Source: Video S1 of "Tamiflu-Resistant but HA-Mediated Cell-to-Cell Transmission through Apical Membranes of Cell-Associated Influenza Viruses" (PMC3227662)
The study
The authors infect monolayers of MDCK cells (a canine kidney epithelial line) with influenza virus and test how infection behaves when viral neuraminidase (NA), the enzyme that helps new virions leave the cell surface, is inhibited or missing.

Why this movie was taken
It follows live cells infected with a recombinant A/WSN/33 virus whose NA coding region is replaced by EGFP. Bright green reports EGFP made from the viral genome, so it marks infected cells; the frame labels indicate phase contrast plus one fluorescence channel (Ph, Fl2), so the cell outlines are probably phase contrast. Confluent cells were infected at MOI 0.0001 with trypsin present (it cleaves the viral hemagglutinin). Single panel, 20x objective, 37°C. One GFP-positive cell and its vicinity were imaged hourly from 24 to 48 h post infection; the printed clock counts from the start of imaging and reads 1 h to 24 h in the usable frames. The printed scale bar is labelled 10 µm (the caption says 50 µm).

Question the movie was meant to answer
What happens over time to the GFP signal in an infected cell and in the cells around it when the virus lacks NA?

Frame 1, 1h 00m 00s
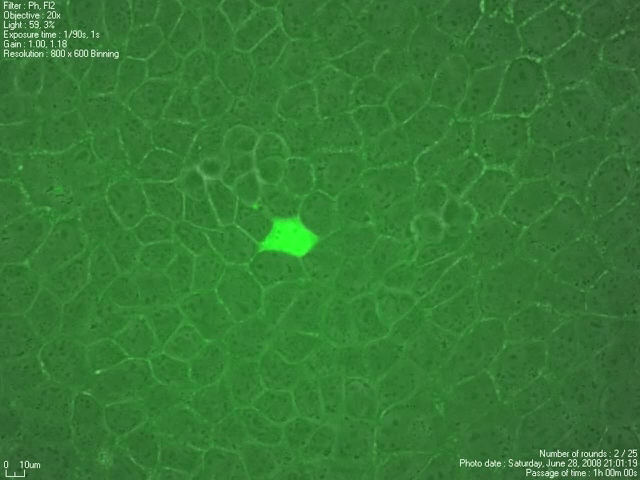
The system is a confluent MDCK epithelium, a sheet of joined kidney cells, in which one visible cell is expressing an influenza genome. In ordinary infection, hemagglutinin (HA) binds sialic acids on the host surface, the virus enters by endocytosis, and its RNA segments are transcribed and copied in the nucleus. New virions bud from the plasma membrane, and NA strips sialic acid so that they are not held there by their own HA. Here EGFP replaces the NA coding region, so fluorescence reports viral gene expression while the usual release enzyme is missing. Trypsin keeps HA cleaved and fusion-competent, so the experiment asks whether infection can still pass to other cells, and whether it reaches adjacent or distant ones.

At about 25 h post infection, one polygonal cell is filled with EGFP, so viral transcription and host translation are well advanced. It still fits tightly among its neighbours, with angular corners and no rounding, so it has not yet visibly succumbed. The surrounding cells form an intact mosaic at background level; they are either uninfected or too early in infection to show EGFP. A tiny bright speck near the infected cell could be a cell fragment or protrusion, but its origin is unclear. At MOI 0.0001, this cell was probably infected by the inoculum.

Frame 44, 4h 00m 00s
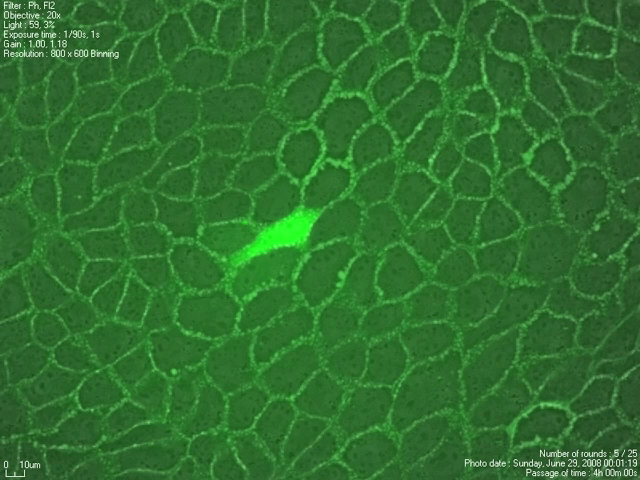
The infected cell keeps its EGFP and stays in the epithelium, but it changes shape: between 1 h and 4 h it goes from a compact polygon to a narrow, tapered wedge drawn out between its neighbours. The stretching is gradual and clearest from 3 h. Because soluble EGFP still fills the cell, its plasma membrane is probably intact, so this is remodelling rather than lysis. Neighbours shift and change outline too, so the motile sheet may be squeezing the cell; virus-induced weakening of its cytoskeleton or adhesion could also contribute.

Across the whole sheet, cell borders become thicker and beaded by 4 h. This reaches cells far from the infected one, so local viral spread is an unlikely cause. The companion movie without trypsin also shows beaded borders, so junction loosening by trypsin is not needed; small surface protrusions or a change of focus remain possible.

A second and third host are probably just beginning to express the viral genome. At 4 h the neighbours on both long flanks are slightly brighter throughout than other cells, although neither stood out at 2 h. Another cell touching the infected one stays at background, so simple glow is unlikely to explain it.

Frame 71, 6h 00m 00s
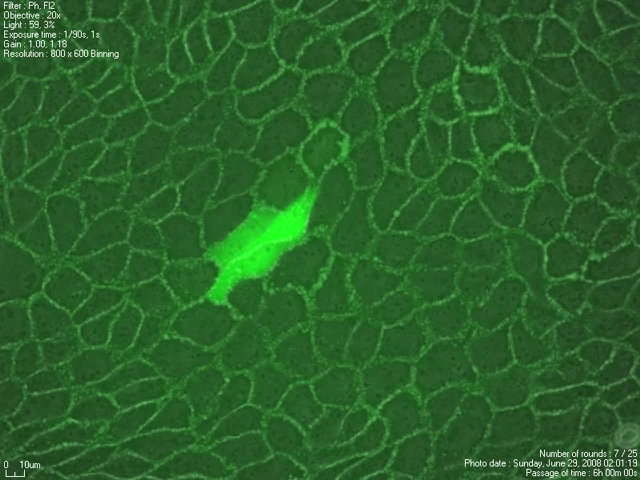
Infection has now clearly reached cells touching the first infected cell. The neighbours on its two long flanks, both faint at 4 h, turn plainly EGFP-positive together by 5 h and brighten further by 6 h, while the sheet's background dims slightly, so this is real accumulation. EGFP fills each neighbour up to its own border, so the faint signals at 4 h were probably early viral expression. The narrow bright tip beyond the wedge is the drawn-out tail of the lower-flank neighbour. Two cells at the upper end are barely above background at 6 h and could be the next hosts.

In other MDCK cultures, viral protein starts to accumulate 2-4 h after infection (PMC2408585), so virus probably crossed before or soon after the start of imaging. The first cell remains bright and unlysed, so its death was not required. No distant cell lights up, which fits virions held at the surface without NA passing across close contacts. Cell fusion or a cytoplasmic bridge could also pass EGFP, but phase contrast shows a border between the first cell and each neighbour, which argues against wide-open fusion.

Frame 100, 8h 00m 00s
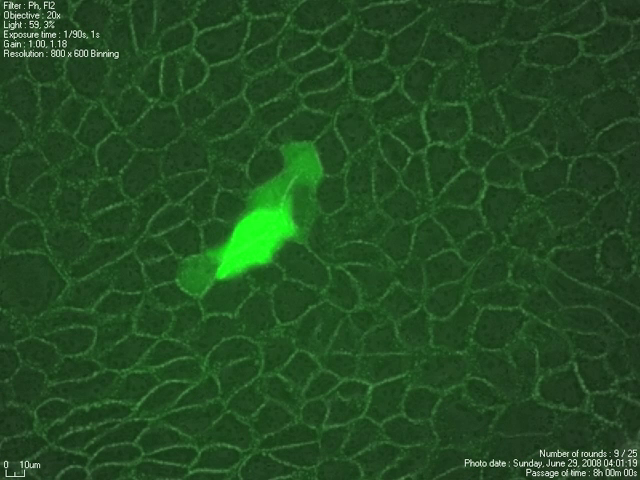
Infection is widening into a contiguous cluster, with a second set of neighbours now expressing the viral genome. By 7 h, EGFP clearly fills two cells at the upper end of the bright group, and both brighten by 8 h. A cell at the opposite end, barely above background at 7 h, is now positive, and another beside the upper pair is faintly so. This graded brightness suggests staggered entry. The new cells follow the flank neighbours by only 2-4 h, whereas MDCK cells in other work released their first virus 4-6 h after infection and needed 2-4 h to start making viral protein (PMC2408585). The original cell may therefore have seeded many of them.

The original cell and its flank neighbours have become almost uniformly bright, probably through strong EGFP accumulation and detector saturation. Phase contrast still shows borders separating them, so a fused mass is unlikely, though small openings could escape detection. The group shows no obvious lysis, and no separate focus appears, still favouring contact-range transfer.

Borders across the sheet are thinner and less beaded again, so the earlier change was not progressive junction damage.

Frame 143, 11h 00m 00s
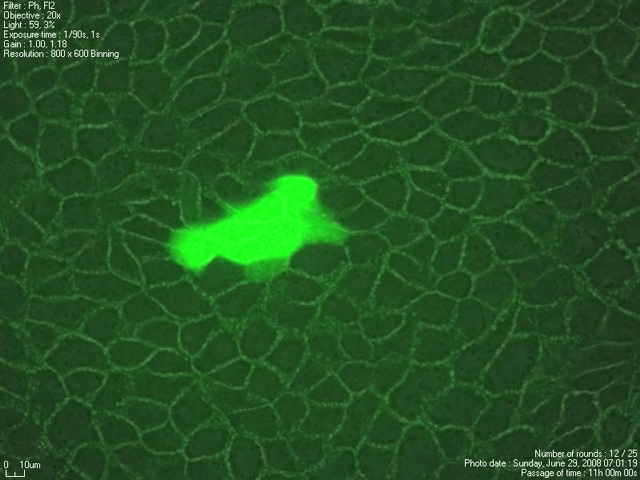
Viral gene expression is maturing within the cluster faster than infection is recruiting new cells. The end cell that was faint at 8h and the upper pair fill with EGFP to near the level of the first cells by 10-11h, about 3-4 h after their signals first became visible. This is probably viral mRNA amplification and EGFP accumulation after earlier entry. The faint cell beside the upper pair is plainly positive by 10h. No new host shows at 9h; then a cell touching the lower flank becomes faintly positive at 10h and distinct at 11h, and a narrow cell on the upper edge is just detectable at 11h. These two follow the first flank neighbours by 6-7 h, long enough for a second round of transmission, although late entry from the original cell is also possible.

These dimmer cells stay distinct from their bright neighbours for hours, and phase contrast still shows borders inside the saturated core, so wide-open fusion is unlikely. The cluster becomes broader and more compact as the sheet shifts, without visible lysis.

Still no distant focus appears. At 10h, two rounded cells outside the cluster meet at a bright cleft, probably a division, suggesting that the EGFP-negative epithelium remains healthy.

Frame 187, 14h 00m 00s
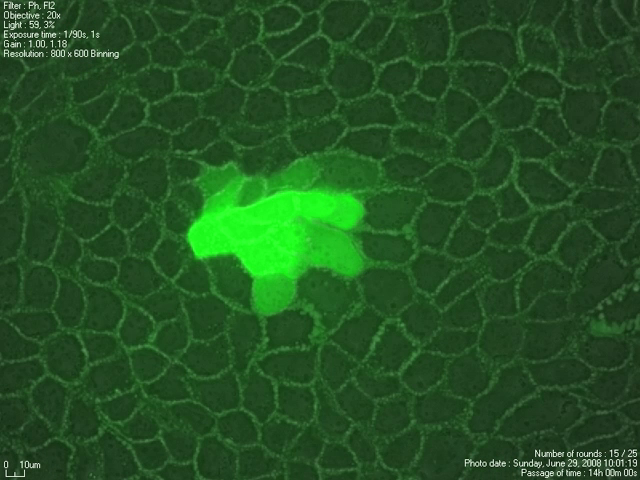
A second round of infection is probably under way, and recruitment is accelerating. The narrow upper-edge cell, just detectable at 11h, is plainly EGFP-positive at 12h, when a second cell on that edge is faint. By 13h that second cell is clear and two more beside the narrow cell are faintly positive. By 14h these brighten, a further cell on that edge joins, and weak EGFP is rising beyond the blunt lobes and in the cells on both sides of the lower newcomer. This rise, 8-10 h after the first flank neighbours lit up, leaves time for those cells to make virus and for new hosts to start expressing EGFP, so secondary producers probably seeded many of them.

The lower newcomer and the dimmer cell beside the upper pair keep accumulating EGFP. Borders remain visible inside the bright core, again arguing against a fused mass. Some cells touching the cluster remain EGFP-negative, so contact does not guarantee prompt infection.

The cluster shows no obvious lysis, and still no clear separate focus; a slightly bright, beaded structure near the field edge lacks a convincing cell-filling signal.

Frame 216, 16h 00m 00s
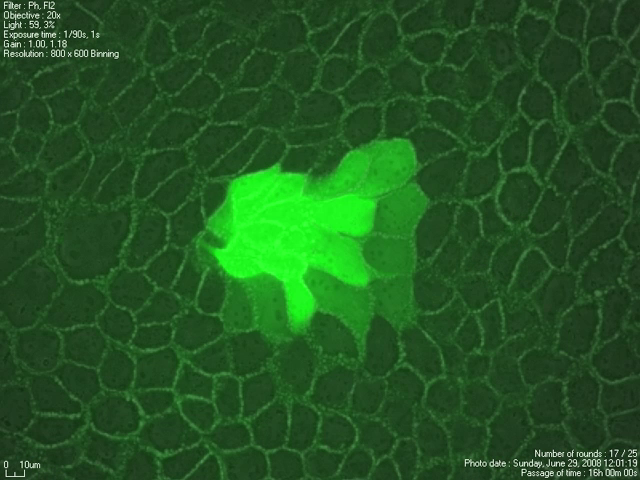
The second wave is now clear: a rim of hosts has begun expressing the viral genome within about two hours. By 15h, weak EGFP fills the cells beyond the two blunt lobes and those on both sides of the lower newcomer, all barely above background at 14h. By 16h these are brighter, and further cells along the lower side and beside the pointed end have joined them. Such closely timed onset suggests that several core cells had matured into virus producers some hours earlier.

The upper-edge cells recruited first are already nearly as bright as the core, and the lower newcomer has become very bright and narrowed. Borders still separate dim from bright cells and persist inside the core, so cell-by-cell infection remains more likely than fusion.

The new hosts mostly touch cells that were already positive, and no distant focus appears, supporting short-range transfer without NA. Recruitment is uneven: some upper-side neighbours remain negative.

The older cells may be starting to fail. The cell at the end beside the dark notch is pointed, retracted and granular, and by 16h a neighbour in the lower core has a thick, bright edge, as if drawing up. Tension in the moving sheet could also shape them, and both keep their EGFP.

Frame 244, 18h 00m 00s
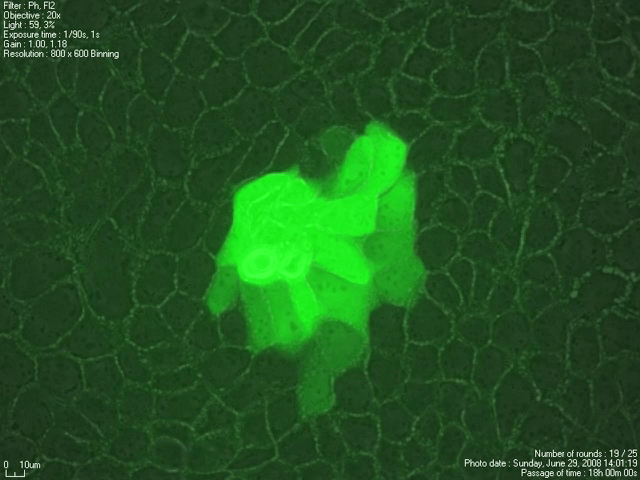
The older part of the infection is probably entering its cytopathic phase while the rim keeps expanding. In the lower core, the cell that had a thick bright edge at 16h has rounded up by 17h; tracing its borders back suggests it is the lower-flank neighbour, infected early. By 18h a second rounded profile with bright halos sits beside it, where the granular, formerly pointed end cell had been. That cell was still flat at 17h, so these are two separately rounding cells rather than one dividing. Both are probably raised above the sheet. They keep their EGFP, so this looks like loss of adhesion or early extrusion rather than lysis.

New hosts are clear by 17h: one beside the pointed end and two below the cluster, then a faint one beside the upper lobe at 18h. Of the lower two, the inner was barely positive at 16h and the outer followed about an hour later, too soon for the inner to have made virus and infected it; cell movement or short-range virus spread could explain its position. Earlier rim cells brighten unevenly, and no distant focus appears.

The notch closes by 17h, but its pointed cell then rounds, so its earlier retraction may have been early cytopathic change.

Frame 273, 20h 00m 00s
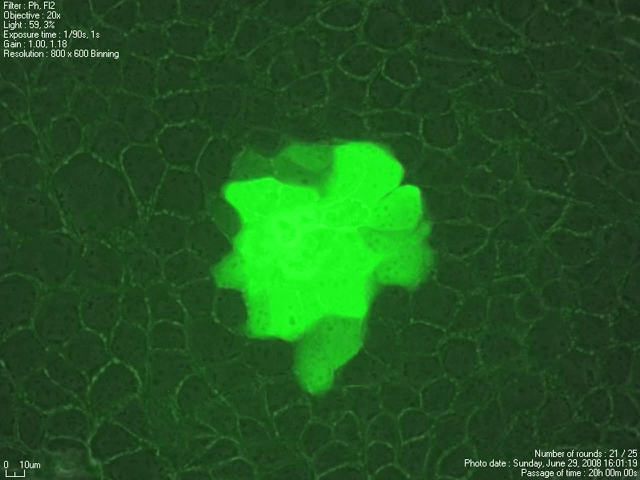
The second-wave hosts are moving from early to strong viral gene expression while a few more neighbours join at the cluster's edge. The weakly positive cells below the core nearly reach its brightness by 20h, about 5 h after their signals became clear, and the flank cell beside the upper lobe follows. Other flank cells and the lowest pair lag, which suggests later entry or slower replication.

Recruitment now fills the gap between the lobes. The faint cell beside the upper lobe brightens, and dimmer cells next to it turn positive by 20h; these are upper-side neighbours that had been spared despite contact. The nearby upper-edge cells that lit up at 11-13h are plausible sources. No separate focus appears.

Rounding is spreading through the core, which strengthens the cytopathic reading. The two profiles do not flatten again: phase contrast shows a blurred heap of at least three raised, rough-edged bodies at 19h, and at 20h newly sharp, ringed profiles beside this hazy mass. The blur probably means that the first cells have risen out of the focal plane. No EGFP loss indicates lysis.

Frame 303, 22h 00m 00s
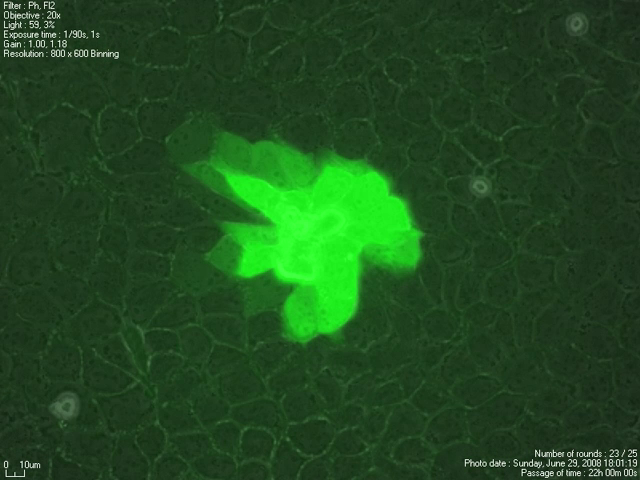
The infected core is probably losing its hold on the epithelium and being extruded. By 21h several rounded profiles with bright rims line up across the core, and by 22h another large one appears lower down while the strongly EGFP-positive area falls by about a quarter from its 20h extent. Surrounding cells stretch into wedges pointing at the core, and dim cells now lie between its arms where bright cells had been. In other MDCK sheets, neighbours of apoptotic cells crawl beneath them with lamellipodia and contract patchy actomyosin cables to close the gap (PMC7810754), so this rosette fits that response, though the actin and any apoptosis are not seen. The core keeps its EGFP, so there is no sign of wholesale lysis; the area shrinks because cells contract and pile up.

Infection still advances at the rim: the cells between the lobes brighten, and weak EGFP appears in cells beyond them, beside the pointed cell, and along the flank and lower edge. Several ringed, EGFP-negative bodies elsewhere are probably floating cells or debris. No distant focus appears.

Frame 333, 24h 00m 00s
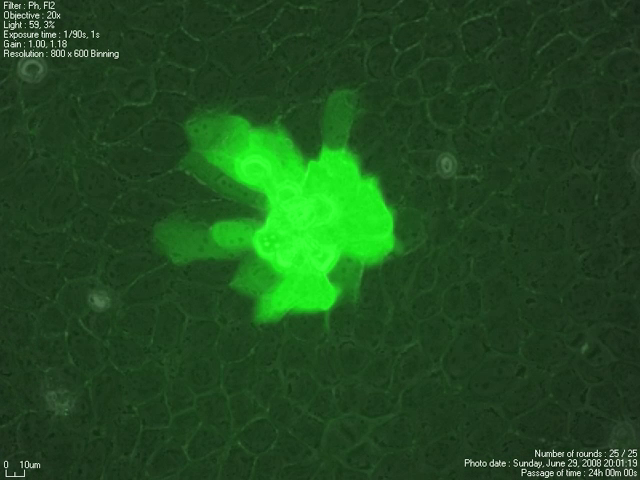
Extrusion of the older infected cells is spreading outward from the core, which strengthens the cytopathic reading. The bright pointed cell rounds into an ovoid by 23h, still tethered to the core by a narrow tail, and by 24h it is a ringed profile, probably lying over its dimmer neighbours. The core becomes a heap of rounded, bright-rimmed cells, one of them granular, perhaps blebbing or vacuolating. Their retained EGFP argues against wholesale lysis, while neighbours keep stretching inward, as if closing the space beneath.

Viral expression still advances at the rim: an upper-edge cell becomes faintly positive at 23h, then brightens and elongates toward the cluster, and the flank cell beyond the lower arm, barely visible at 22h, is now clear. A dim cell also appears in the lower notch.

Over 24 hours, one visible EGFP-positive cell has become a single contiguous focus, with no distant one. Without NA, infection still passes between cells, probably through close contact, although the movie shows EGFP rather than virions.

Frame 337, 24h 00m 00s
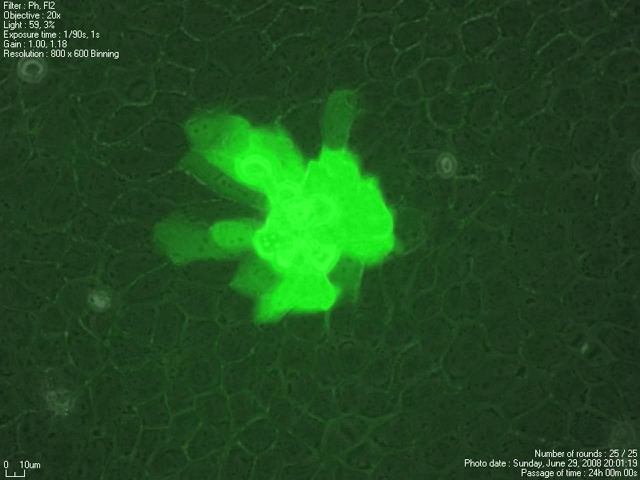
The infected epithelium has not changed, because this is the same moment shown again: the printed clock and acquisition time are identical, and every cell keeps its place, outline and EGFP level. The repeat therefore says nothing about whether infection or extrusion has stopped. When recording ended, the system was still active, with weakly EGFP-positive hosts at the rim, probably early in viral expression, and rounded, EGFP-retaining cells heaped over the core.

My earlier "no distant focus" needs one limit: it covers only this field and cells with detectable EGFP, so virus that had travelled farther, or had entered cells too recently to show EGFP, would be missed. Within that limit, the single contiguous focus still favours short-range passage of the NA-deficient virus, but it cannot separate transfer at cell contacts from virions diffusing a very short distance.

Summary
Influenza virus enters MDCK cells through HA, copies its genome and buds from the plasma membrane, where NA normally frees virions from sialic acid. Here EGFP replaces the NA coding region, so fluorescence reports viral gene expression. At 1h (about 25h post infection), one cell in the intact epithelium was positive. Both flank neighbours were faint at 4h and clear by 5h, with more cells by 7-8h, probably after entry before or soon after the start of imaging. EGFP then accumulated while recruitment nearly stopped at 9h. New hosts appeared singly from 10-11h, then faster, and a rim lit up by 14-16h, probably seeded by the first neighbours once they produced virus. Staggered brightness and borders that persist in phase contrast even inside the saturated core favour separate infections over fusion. Recruitment continued at the rim to 24h. Core cells rounded from 17h, one and then two, and the rounded group grew into a heap by 24h while neighbours stretched inward. This is probably extrusion; the rounded cells kept EGFP, without obvious wholesale lysis.

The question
Without NA, EGFP expression spreads from one visible cell to its neighbours and forms a single contiguous focus that expands to about 19-20h, then contracts as its core rounds up although new rim cells still join. The movie answers what happens to the signal clearly: 1h shows one cell, 8h a small cluster, 16h a dim new rim, 20h a large patch, and 24h continuing rim recruitment around rounded cells. It answers how infection passes only partly. Contiguous growth with no detectable distant focus in this field supports short-range transfer, probably at cell contacts, but virions are not seen and very short diffusion remains possible. In the companion movie without trypsin, the followed cell kept its EGFP and rounded up, yet no adjoining cell became visibly positive by 24h. Spread therefore probably needs cleaved HA, which argues against simple EGFP leakage. In lung epithelial cells, nanotubes carried influenza genomes despite oseltamivir (PMC5216422), but that route alone would not obviously need trypsin. With one focus and no NA-positive comparison, the movie cannot show how much NA loss restricts or slows spread.

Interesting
1. Recruitment came in waves, nearly stopping around 9h before climbing from 10-11h to 14-16h. The 6-7h from the first neighbours' signal to the next recruits fits the time hosts need to become producers: other MDCK cultures made viral protein from 2-4h and released virus from 4-6h after infection (PMC2408585). Confidence is moderate, from one focus. Test: track onset times across many foci, and block new entry with HA-neutralising antibody at chosen times.

2. Some upper-side neighbours stayed EGFP-negative despite contact, and the cells between the lobes became positive only around 18-20h. Contact quality, polarised budding or innate resistance could explain this. The unevenness is clear; its cause is unknown. Test: combine junction and virion imaging with an interferon-response reporter, then block that response.

3. Rounded, EGFP-retaining cells accumulated from 17h and piled over the core at 21-24h while neighbours became wedge-shaped. The isolated infected cell in the no-trypsin movie rounded too, so rounding does not need a spreading focus. The epithelium may expel infected cells before lysis, removing virus producers or moving them elsewhere. Extrusion is probable; its consequence is a guess. Test: z-stack imaging with actin, caspase and membrane-integrity reporters, Rho-kinase inhibition, and infectivity assays on shed cells.

